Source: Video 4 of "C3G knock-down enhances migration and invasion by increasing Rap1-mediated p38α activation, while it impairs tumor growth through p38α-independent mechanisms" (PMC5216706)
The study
The authors reduce C3G (an activator of the small GTPase Rap1) with an shRNA in immortalized mouse embryonic fibroblasts (MEFs), with or without p38α, and test motility in wound healing assays. Other experiments use HCT116 colon carcinoma cells.

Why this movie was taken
It is one of four time-lapse films comparing wild-type MEFs, C3G knock-down MEFs, p38α-/- MEFs and p38α-/- MEFs with C3G knock-down (probably this one). A confluent layer is scratched to leave a cell-free gap. In the paper's wound assays, MEFs are pre-treated with mitomycin C to block growth and kept without serum. Transmitted-light (phase contrast) greyscale, single panel, no fluorescent marker. The printed clock runs from 0 to about 48 h over 193 frames, about 15 min apart. Scale bar 250 µm.

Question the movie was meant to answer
How do cells lacking p38α and depleted of C3G behave at the wound borders and in the gap, and how do they relate to their neighbours over time?

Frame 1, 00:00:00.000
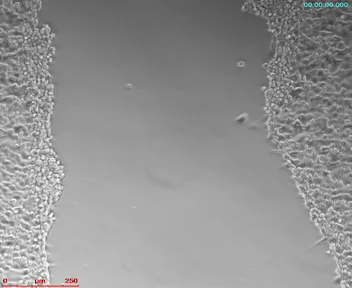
Two sheets of mouse embryonic fibroblasts face each other across a scratch, and they can repopulate it only by crawling if mitomycin C has blocked division, as in the paper's assays. Normally, fibroblasts freed from contact on one side polarise toward the open space: Rac-driven actin pushes out a lamellipodium, integrins grip the substrate, and myosin pulls the rear forward. C3G activates Rap1, which in other cells promotes integrin adhesion and stabilises cadherin contacts; p38α is a stress kinase that also influences migration. The movie asks what cells that probably lack p38α and are depleted of C3G do: whether they advance, and whether they stay with their neighbours or leave singly.

At time zero the wound is fresh, about 700 µm wide and wider at one end, and almost empty apart from a few isolated cells or remnants. Along both borders, small, rounded, phase-bright cells are heaped in a band several cells deep, probably detached or pushed back by the scratch and not yet respread. Behind them the sheet remains confluent and better attached. A few thin spikes extend from one border; they could be early protrusions or retraction fibres, and one frame cannot tell. No broad lamellipodia are visible, so organised migration has yet to begin.

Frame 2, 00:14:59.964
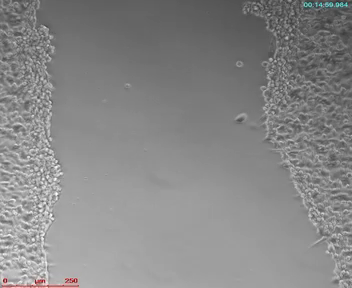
The fibroblasts have not yet begun to close the wound. Both borders and the isolated cells in the gap shift together slightly in the same direction, which is stage drift and not migration, so the gap keeps its width. Within the heaped rim, some rounded cells change position relative to their neighbours, which suggests they are loosely held and settling, but they remain round and have not spread. The long spikes on the sloping border persist at much the same length. This favours retraction fibres or stable anchored processes over growing protrusions, though 15 minutes is too short to decide.

A lag is expected: rounded fibroblasts must rebuild integrin adhesions and polarise their actin before they can pull forward, which commonly takes tens of minutes to hours. C3G depletion could alter that respreading, but not necessarily by lowering Rap1: this study's own title reports more Rap1-mediated p38α activation after C3G knock-down [listed in PMC8466177], and that p38α branch should be missing here. This interval cannot distinguish any such effect from ordinary recovery after scratching.

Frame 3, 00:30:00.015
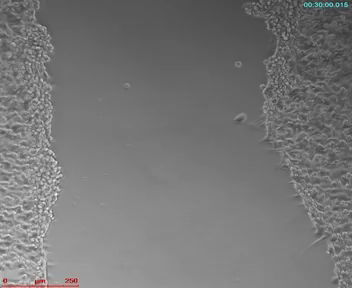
The fibroblasts on the sloping border are beginning to probe the wound, although the sheet itself has not advanced. Several edge cells now carry thin, pointed processes where the margin was smoother 15 minutes ago. The longest spike reaches roughly 10-20 µm further into the gap while its base stays put, and another higher on the same border also lengthens. This shifts the earlier reading from retraction fibres toward growing protrusions for at least these spikes. A change in brightness may make the faintest ones easier to see.

Actin polymerisation probably drives these processes outward, and new integrin adhesions near their tips could anchor them before myosin pulls the cell bodies forward. They are narrow, with no broad lamellipodia resolved. Where rounded cells are heaped thickly, including most of the opposite border, protrusion is scarce, probably because those cells are still poorly attached. Edge cells evidently can protrude, but the effect of C3G or p38α loss cannot be judged without the other genotypes.

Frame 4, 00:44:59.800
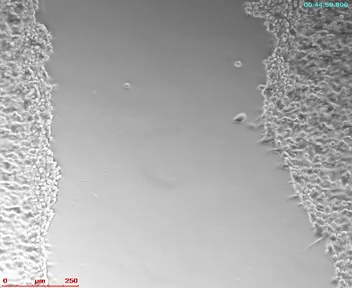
The fibroblasts are still in the probing phase: edge cells hold thin processes out over the bare substrate, but neither sheet has moved its cell bodies forward. On the sloping border, the spikes beside the isolated cell are a little more distinct, while the longest spike farther along has gained little, if anything. Its earlier extension has therefore slowed, as expected if actin-driven tips pause until new integrin adhesions can bear load.

The opposite border also carries short processes, clearest where the heap of rounded cells thins out, with one more along its upper stretch. Some were faintly present before, and the brighter image exaggerates them, so new growth is uncertain. Their position still suggests that well-attached cells protrude first. The heaped cells stay round and clustered, probably still poorly attached to the substrate. No cell has visibly left its neighbours, so any adhesion defect from C3G loss remains untested.

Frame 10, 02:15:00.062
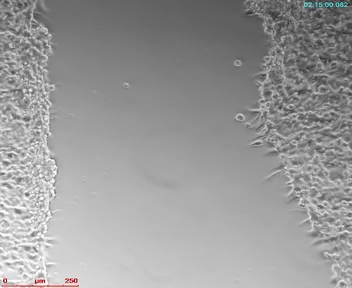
The fibroblasts are moving from probing to early migration, but mainly on the sloping border. Edge cells there have stretched into tapered, spindle-like shapes. One group below the isolated cell now reaches roughly 25 µm farther into the gap, and midway down a process that was barely visible at 1:00 has grown to about 90 µm. Actin-driven extension is probably now backed by adhesions firm enough to carry load. The longest early spike, by contrast, has shortened while its base thickened, so protrusions are still being remodelled.

The heaped rounded cells on both borders have become fewer and flatter, and protrusions now emerge where the upper sloping rim was heaped. This fits rounded cells respreading, though some may have detached. The opposite front has only short processes and has not advanced.

The isolated cell abruptly lost its elongated shape at about 1 h 15 min, then was fully round from about 1:45, suggesting lost adhesion or injury. The leading cells still appear connected to their sheet, so there is no clear dispersal yet.

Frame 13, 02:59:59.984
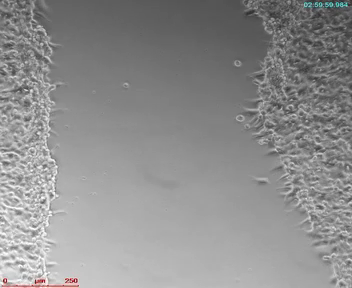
The first fibroblast has left its sheet, so single-cell dispersal has begun. The cell behind the long process midway along the sloping border moved outward over about 30 minutes, freed its rear between 2:30 and 2:45, then slowed. It now lies as a spindle with a narrow process aimed into the gap, 30-40 µm from its neighbours. Front adhesions probably held while myosin pulled the rear free. Weaker cell-cell contacts after C3G depletion could ease this separation, but fibroblasts often migrate singly, and one cell cannot show a genotype effect.

Attachment is less secure elsewhere: the leading spindle below the isolated cell abruptly retracted and rounded by 2:30, losing its earlier advance, and has only partly flattened since. Failed adhesion is the likelier cause, since it stays single; mitotic rounding is less likely, especially if mitomycin C was used.

The opposite border is now probing more actively, with several processes about 30-50 µm long, though its cell bodies have not advanced and its thickest heap remains bare of them.

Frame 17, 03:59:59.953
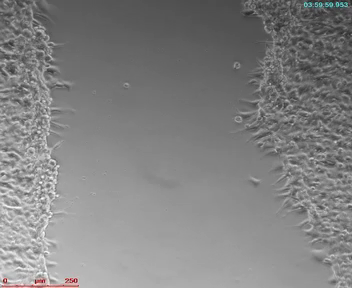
The fibroblasts are now polarising along both borders, so the opposite sheet has left its lag although its cell bodies have barely advanced. Its processes have lengthened steadily over the hour to roughly 50-80 µm, and one upper cell has begun to push a thicker, darker body out behind its tip, suggesting that adhesions there are starting to bear load. Its thickest heap still sends out almost nothing, which supports poor attachment as the local limit.

On the sloping border, the cell that had rounded below the isolated cell is elongated again, and a fine process beside it now reaches about 50 µm into the gap. Recovery makes lasting injury unlikely.

The detached fibroblast advanced only about 20-25 µm. Its long leading process shortened while its body moved up and became compact, as if myosin were drawing it toward front adhesions. Its distance from the sheet widened to about 50 µm, but no second cell has clearly escaped, so dispersal remains an exception.

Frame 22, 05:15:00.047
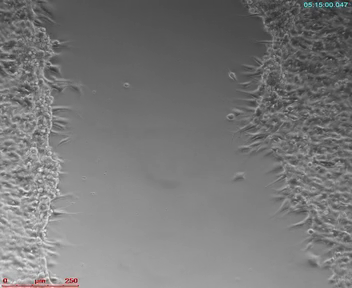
The fibroblasts are shifting from probing to traction, as cell bodies now follow their processes outward on both borders. On the opposite border, the upper leader advances about 30-35 µm behind a broader, fan-like front. Lower down, a spindle has pulled clear of the edge, with no visible link left, so it is probably a second escape. Dispersal is therefore no longer confined to one sheet, although most edge cells stay in contact behind their processes.

The first detached fibroblast has sped up, covering roughly 50 µm in 75 minutes. It is now more spread, as if new front adhesions support steadier traction.

The heaped rims are also recovering: longer spindles extend from the upper sloping rim, and new processes emerge beside the opposite heap. Of the two rounded cells off the sloping border, the upper one travels about 45 µm, mostly along the gap, and becomes tapered by 5:15. That suggests it is viable and trying to re-attach. The lower one moves about 25 µm outward and stays round, with a process from the sheet reaching it, so it may be carried by its neighbours. Without the other genotypes, easier detachment cannot be credited to C3G loss.

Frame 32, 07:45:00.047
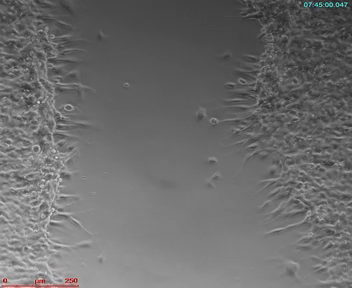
The fibroblasts have moved into broader outgrowth, with more single cells ahead of both sheets. The opposite border now carries a fringe of long processes: one curved cell near its lower end stretches to roughly 160 µm, and another has its body well out on a thin tail still tied to the edge. Front traction is probably outpacing rear release. Tips on the lower sloping border advance about 75 µm, while the thickest heap remains the slowest.

The first detached fibroblast covers 80-90 µm and is joined by a tip cell of the same border, whose rear lets go at about 6:00. Another escapes beside the lower rounded cell, which stays round and seems tethered to the sheet by a process. Separate cells also appear off the opposite border from about 6:00 to 6:30 and then move inward, so dispersal is now recurrent. The spindle I called a second escape no longer stands clear; neighbouring processes have caught up with it.

The first sign of division also appears: an edge cell of the sloping fringe rounds at 6:00, is a doublet at 6:15 and has flattened by 6:30. A spindle off the opposite border rounds by 7:30, by detachment or mitotic entry. Weakened cohesion fits C3G loss but is not proven.

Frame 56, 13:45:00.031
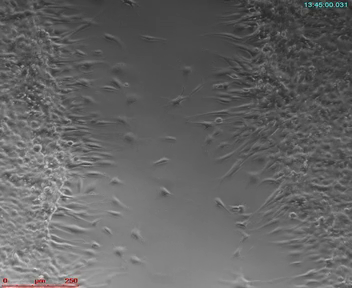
The fibroblasts have shifted from a fringe of processes to sustained scattered migration, and some now clearly divide as well. Spindle tips advance roughly 100 µm on both borders and many single cells run ahead, while the dense sheet margins move far less, so loosely connected cells are filling the gap. Two free leaders cover about 160-170 µm in six hours, probably by repeated front adhesion and rear release. Cells still in the fringe stay roughly parallel, so contact guidance probably persists despite weak cohesion. The slow heaps now send out long spindles too, supporting delayed respreading as their limit.

The cell round at 7:45 off the opposite border is a doublet at 8:00 and two separate cells by 8:30. One free cell compacts by 9:45, is a bright doublet at 10:45, and two spread cells lie there by 11:45. Another, near the lower opposite fringe, is round at 10:45, a doublet by 11:15 and two cells by 12:15. These are mitoses, so any mitomycin C block is incomplete.

In the companion film of p38α-/- cells that keep C3G, both fronts are still nearly even and cohesive at this time. C3G depletion is thus a plausible cause of the scattering, although one film of each, at different densities, cannot prove it.

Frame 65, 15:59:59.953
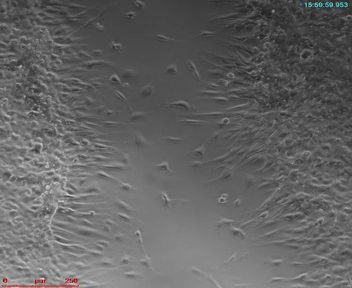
Division is now adding cells to the gap alongside migration. A free cell near the top is round at 14:15-14:30, lobed at 15:00 and two cells by 15:30. In the lower gap, a cell round at 14:00 is already a pair at 14:15. Off the upper opposite border, another is round at 15:15, a doublet at 15:30 and a respreading pair at 16:00. Near the sloping border, the earlier doublet has resolved into spread cells, strengthening its reading as mitosis, and at 16:00 a bright round cell sits against a smaller neighbour there. Two free cells in the centre round at 15:00 and 15:30 and are now elongating, but two daughters are not yet clear. Mitotic cells normally dismantle focal adhesions [PMC9106588], and in bronchial epithelial cells blocking Rap1 increases mitotic rounding [PMC5505699]. One cell beside the sloping border stays round and single throughout. It is the isolated cell that lost its shape at 1:15, now round for about 14 h, so poor attachment or damage fits it better.

Migration continues unevenly. Fringe tips gain roughly 25-40 µm, while several central cells barely move and others cover about 50 µm, some turning along the gap. Free cells from both sides probably now mix in its upper part, with no continuous sheet behind them.

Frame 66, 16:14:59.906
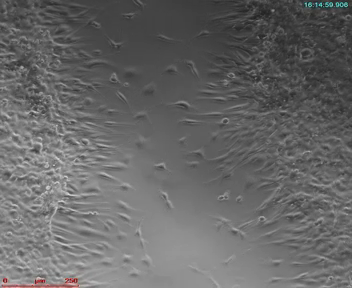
The fibroblasts keep dividing while they migrate, and division now also appears inside the attached fringe. In the lower opposite fringe, a rounded cell lying along a process becomes a bright doublet, probably cytokinesis, although respread daughters are needed to confirm it. Off the sloping border, the bright round cell is now a doublet lying beside its smaller neighbour. A cell in the lower sloping fringe newly rounds up; it could be entering mitosis or briefly losing adhesion.

Two free cells in the central gap, both rounded within the last hour or so, now stretch along the gap into two-lobed figures with a narrow waist. This is probably late cytokinesis, with daughters starting to pull apart. Each also loses a long thin process, about 60-80 µm, within these 15 minutes. Mitotic cells commonly keep retraction fibres to their old adhesions, so the processes probably let go or were drawn in as the daughters began to respread. Both figures lie along the gap, so division as well as steering can place cells in that direction. The sheets and most fringe tips barely move, so the gap stays open.

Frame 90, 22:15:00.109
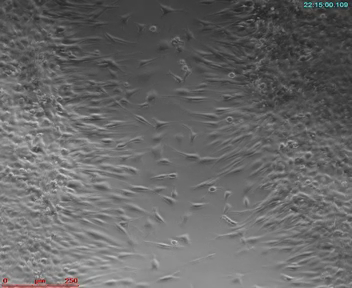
The fibroblasts are now filling the gap with a thickening fringe of spindles and by division among the cells ahead of it. The opposite fringe advances steadily by roughly 50-80 µm and becomes denser while its cells stay nearly parallel, so contact guidance probably still orients them. Free cells colonise the formerly empty lower gap, and some touch the fringe or each other through thin processes, but no continuous sheet forms.

The two central two-lobed cells each separate into two by about 16:45, confirming division, and the doublet off the sloping border separates and respreads by about 19 h. A central doublet at 21:15 becomes an elongating pair by 22:15. Two round cells higher up become a doublet and a lobed cluster; the latter could be division or blebbing death. Three other free cells are newly round, so their fate is open. Mitomycin C block therefore looks incomplete or absent here.

Two cells along the upper sloping fringe stay round and almost stationary for all six hours. They are the two isolated cells first seen off that border, now overtaken by the fringe. The lower has been round for about 20 h and the upper since about 8 h, too long for ordinary mitosis; poor attachment, damage or mitotic arrest could explain them.

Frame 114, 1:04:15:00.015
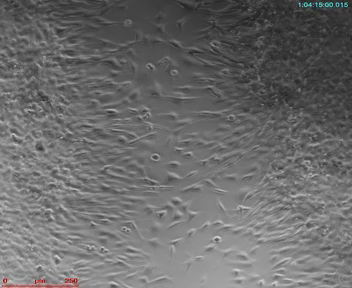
The fibroblasts are linking the two fringes by loose bridges while division keeps adding cells. Spindles from both sides now meet or nearly meet at several levels, and a chain of thinly touching cells crosses the upper gap. Lower fringe tips on the opposite border gain only about 50 µm in six hours. Free cells have become denser in the lower gap, but no tight front forms.

Of the cells round at 22:15, the lowest free one is a doublet by 23:15 and a spread pair an hour later, supporting mitosis. The lobed cluster gives way to spread cells, favouring division over death. Several doublets appear and resolve in the opposite fringe around 24 h, and three more lie there now. In other MEFs p38α restrains proliferation on contact, so its loss could help. It is not required, however: in the companion films, wild-type and C3G-depleted MEFs that keep p38α also divide in the open gap.

The two round cells by the sloping fringe are still there, the lower one round for about 26 h and the upper for about 20 h. Ordinary mitosis is ruled out; arrest, damage or failed adhesion remain possible.

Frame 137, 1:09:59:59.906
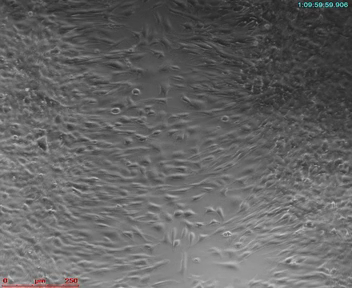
The fibroblasts have joined into a loose network across the middle of the wound, leaving open substrate mainly as small upper pockets and a shrinking lower clearing. Spindles from the two sides interdigitate nearly in parallel, without forming two tight fronts, and opposite fringe tips in the lower gap gain roughly 50-60 µm. From about 30 h, several cells at the lower midline lie along the gap instead of across it. Contact inhibition of locomotion may be turning them as approaching cells crowd their path.

Division continues: the round central cell becomes a doublet by 29:15 and then respreads, and doublets in the opposite fringe resolve while others appear. One round cell by the sloping fringe remains, now round for about 32 h; its upper companion dims from about 29 h and is barely distinguishable, so it may have flattened or been overgrown.

Inside the opposite sheet, a dark patch enlarges into a sharp-edged polygon about 40-50 µm across. It sits where a large rounded cell lay during the first 15 h and has been dark since, which favours a cell spreading there. Neighbours pulling apart would also fit, but a tear need not have lasted in one place so long.

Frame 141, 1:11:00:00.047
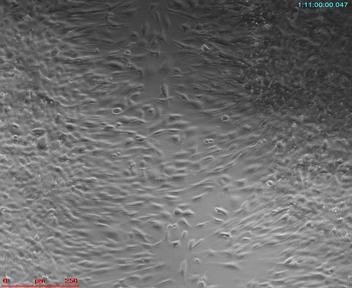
The fibroblasts spend this hour mainly dividing within the network, while the fringe tips barely advance. Two neighbouring cells near the midline are round at 34:15, become doublets at 34:30 and largely respread by 35:00, which supports mitosis. A third cell close to them rounds at 34:30 and is a doublet at 34:45. The lobed doublet by the lower sloping fringe elongates over the same hour, as daughters do when they rebuild adhesions.

One of the midline cells lying along the gap rounds at 34:45 and is a doublet at 35:00, so division reaches these crowded cells too. Another doublet appears above it, and a newly round cell in the sloping fringe remains undecided. Cells already touching neighbours still divide, which fits weak contact inhibition after p38α loss. Crowding is still loose here, though, and MEFs that keep p38α also divide in the companion films, so this is no evidence for p38α.

The polygonal patch in the opposite sheet loses its sharp edge as bordering cells spread or round beside it, but its core stays dark. The long-lived round cell by the sloping fringe persists at about 33 h.

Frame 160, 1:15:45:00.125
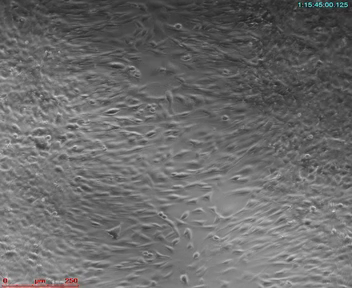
The fibroblasts have nearly erased the lower clearing by crowding it with spindles, mostly from the sloping side, while the middle network becomes a denser, roughly parallel layer. Cells in the last lower openings still point several ways and touch through thin processes, so the join remains loose. One upper pocket also persists, perhaps because few cells turn into it.

Division continues: the earlier midline doublet resolves into spread cells by about 36:30, and new doublets appear elsewhere. A large rounded cell in the central opposite fringe is different: it has stayed single for about seven hours, since before 30 h, and elongates only around 37:30, which favours transient loss of spreading over ordinary mitosis. The round cell by the sloping fringe has now lasted about 38 h.

In the lower opposite fringe, a diffuse dark patch abruptly sharpens into a triangle by 39:45, probably a broad cell contracting or neighbours pulling apart. The older polygon enlarges again around 38:15; because it is darker than bare substrate and never leaves its place, it is more likely a flat cell than a gap.

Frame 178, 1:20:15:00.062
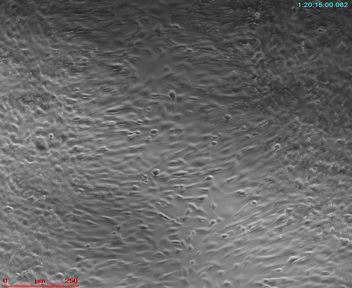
The fibroblasts are completing a loose, crowded layer, filling most of the remaining substrate without forming tight seams. Broad, faint cells spread into the upper pocket, mainly from about 42 h, narrowing it from roughly 150 to 100 µm; its persistence therefore reflected slow entry, not exclusion. Spindles subdivide the lower clearing, though a small bare patch remains beside the sloping fringe.

The triangular patch in the opposite fringe behaves as a cell: it compacts into a lobed body by 40:30, becomes irregular by 41:15 and rounded by 42:00. I can therefore drop the idea of neighbours pulling apart. Small bright bodies around a diffuse remnant at 43:30 could mean fragmentation, failed division or nearby daughters.

At the upper pocket's lower edge, a spindle lying along the gap retracts and compacts, leaving a thin tail. The lobed pair beside that pocket gives way to spread cells, and new doublets appear centrally, so division probably continues in crowded areas. The round cell by the sloping fringe has lasted over 42 h, and by about 43:15 a second, smaller round cell has appeared within the fringe just below it.

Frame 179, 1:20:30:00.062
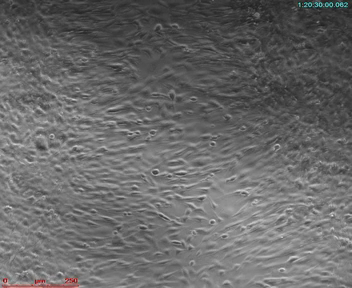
The fibroblasts spend these 15 minutes rounding, dividing and respreading in place, while the loose layer hardly advances: the upper pocket and the bare patch beside the sloping fringe keep much the same size.

In the lower opposite fringe, a short, dark, elongated cell is replaced by a compact bright doublet, probably cytokinesis, though respread daughters are needed to confirm it. Near the midline, a tight small pair draws out into slender spindles, as expected if daughters are rebuilding integrin adhesions. A cell below the upper pocket and another above it newly compact, which could be mitotic entry or brief loss of adhesion. The large central round cell remains single.

At the edge of the bare patch, a rounded cell becomes a thin, beaded shape; division, respreading or fragmentation are all possible. The retracted spindle below the upper pocket keeps its tail without respreading, so its rear probably remains anchored. Crowding still does not stop shape changes, but this says nothing specific about p38α or C3G.

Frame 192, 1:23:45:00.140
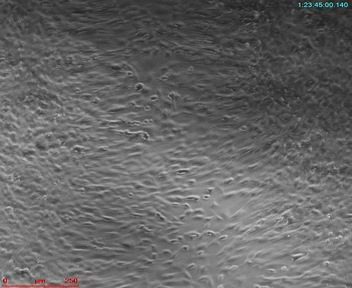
The fibroblasts keep turning over shape and number within a nearly closed layer, while the last openings fill slowly. The bare patch beside the sloping fringe persists with spindles bordering it; the upper pocket is only a little smaller.

Division is the clearest activity. In the fringe above the patch, a cell round at 45:30 is a doublet by 46:00 and an elongating pair by 46:45. At the patch's inner edge, another rounds by 45:00 and splits by 45:30. Its daughters stay compact until one elongates by 47:45, so respreading speed varies, probably with how fast integrin adhesions rebuild. The large central round cell becomes lobed by 45:00 and is no longer round by 45:30, favouring division or respreading over death.

Near the midline, a hooked, lobed body persists from 45:00 at the end of a row of touching cells, perhaps a cell poorly anchored among its neighbours. The long-lived round cell by the sloping fringe finally loses its round outline at about 46:15, after some 44 h, and lies as a short irregular body; late spreading or collapse are both possible. The cell still round nearby is a different one, which appeared at about 43:15. Repopulation thus combines loose migration with division, which no single genotype can apportion to p38α or C3G loss.

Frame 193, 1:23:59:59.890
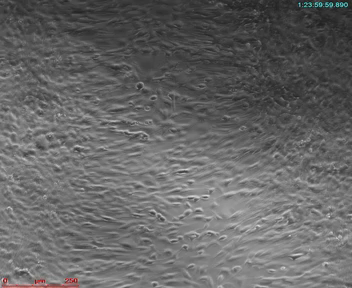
The fibroblasts end the film still changing shape within a loose, nearly closed layer, and the upper pocket and the bare patch remain open. At the patch's inner edge, the second compact daughter now flattens and elongates like its sister, probably as integrin adhesions rebuild; this completes that division about 2.5 h after the split. Below the upper pocket, a rounded pair thins into spindles, and a neighbouring doublet loses its bright outline, both consistent with respreading.

Other cells compact meanwhile. A new rounded body appears beside a short, lobed pair in the lower opposite fringe, possibly entering mitosis or briefly losing adhesion. The retracted spindle below the upper pocket keeps its tail, and the hooked body persists, so neither has respread.

Over 48 h, these cells protruded, dispersed singly and interdigitated without tight seams, while division added cells. In the companion films, p38α-/- MEFs that keep C3G stay broad and flat behind nearly even fronts, whereas C3G-depleted MEFs that keep p38α also scatter as spindles. C3G depletion is therefore a plausible cause of the scattering here without p38α, but with one film each and unequal cell density the link is not proven.

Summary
Wounded fibroblast sheets refill a gap by crawling: actin pushes processes outward, integrin adhesions hold them, and myosin brings the cell body forward. Here both borders began as heaps of rounded cells facing a gap about 700 µm wide, and nearly 1 mm at one end. Edge cells probed with thin processes from about 0:30, first on the sloping border, and the first cell broke free between 2:30 and 2:45. Cell bodies followed on both borders by 5:15, and single-cell dispersal was recurrent by 7:45. The thickest heaps lagged, probably while their cells rebuilt adhesions. By 16:00 free cells were scattered across the gap ahead of fringes of nearly parallel spindles. Rounding, doublets and respreading pairs, probable from 6:15 and clear from 8:00, show that division added cells. The fringes met through loose bridges by 28 h and formed a network across the middle by 34 h. By 48 h a crowded layer covered nearly everything except an upper pocket and a small bare patch.

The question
The movie answers the description well; the video list names Video 4 as p38α-/- MEFs with C3G knock-down, which fits the file order. At the borders, cells protrude narrow processes and become spindles, without a broad, tight front (3:00, 5:15). In the gap, many move singly or in loose contact, and some turn along it (7:45–16:00). Neighbours stay roughly parallel, touch through thin processes and later interdigitate without visible tight seams (28:15, 34:00–48:00). The companion films add a comparison. p38α-/- MEFs with C3G advance as flat, cohesive sheets with nearly even fronts and halve their gap in about 18–19 h. These cells scatter and halve a wider gap in about 14 h. C3G-depleted MEFs with p38α also scatter, and halve theirs in about 8 h. This fits C3G depletion loosening the cells and speeding entry even without p38α, with slower filling when p38α is absent. It is not proof: there is one film each, starting density and gap width differ, junctions are unlabelled, and division contributes. Rap1 activity is not reported by the movie, and C3G depletion need not lower it.

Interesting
First, cells divided repeatedly, even among touching neighbours: two midline cells went from round at 34:15 to doublets at 34:30 and had largely respread by 35:00. A mitomycin C block was therefore incomplete or absent, so closure mixes migration with proliferation. Wild-type and C3G-depleted MEFs with p38α also divide in their gaps, so p38α loss is not needed. EdU labelling and a verified block across all four genotypes would separate the two.

Second, one of the two isolated cells off the sloping border rounded up at about 1:45, was overtaken by the fringe, and stayed round and single until about 46 h. The other was round from about 8 h to 28 h. That is far too long for ordinary mitosis; damage, failed adhesion or arrest could explain it. My certainty is high for persistence and low for mechanism. Phospho-histone H3, a death dye and paxillin staining would discriminate.

Third, cells at the lower midline lay along the gap from about 30 h, as approaching spindles crowded them. Contact inhibition of locomotion could redirect them; this is tentative, since crowding, or divisions oriented along the gap as at 16:15, might suffice. Tracking pairwise collisions in sparse culture, with C3G and p38α restored separately, would test it.

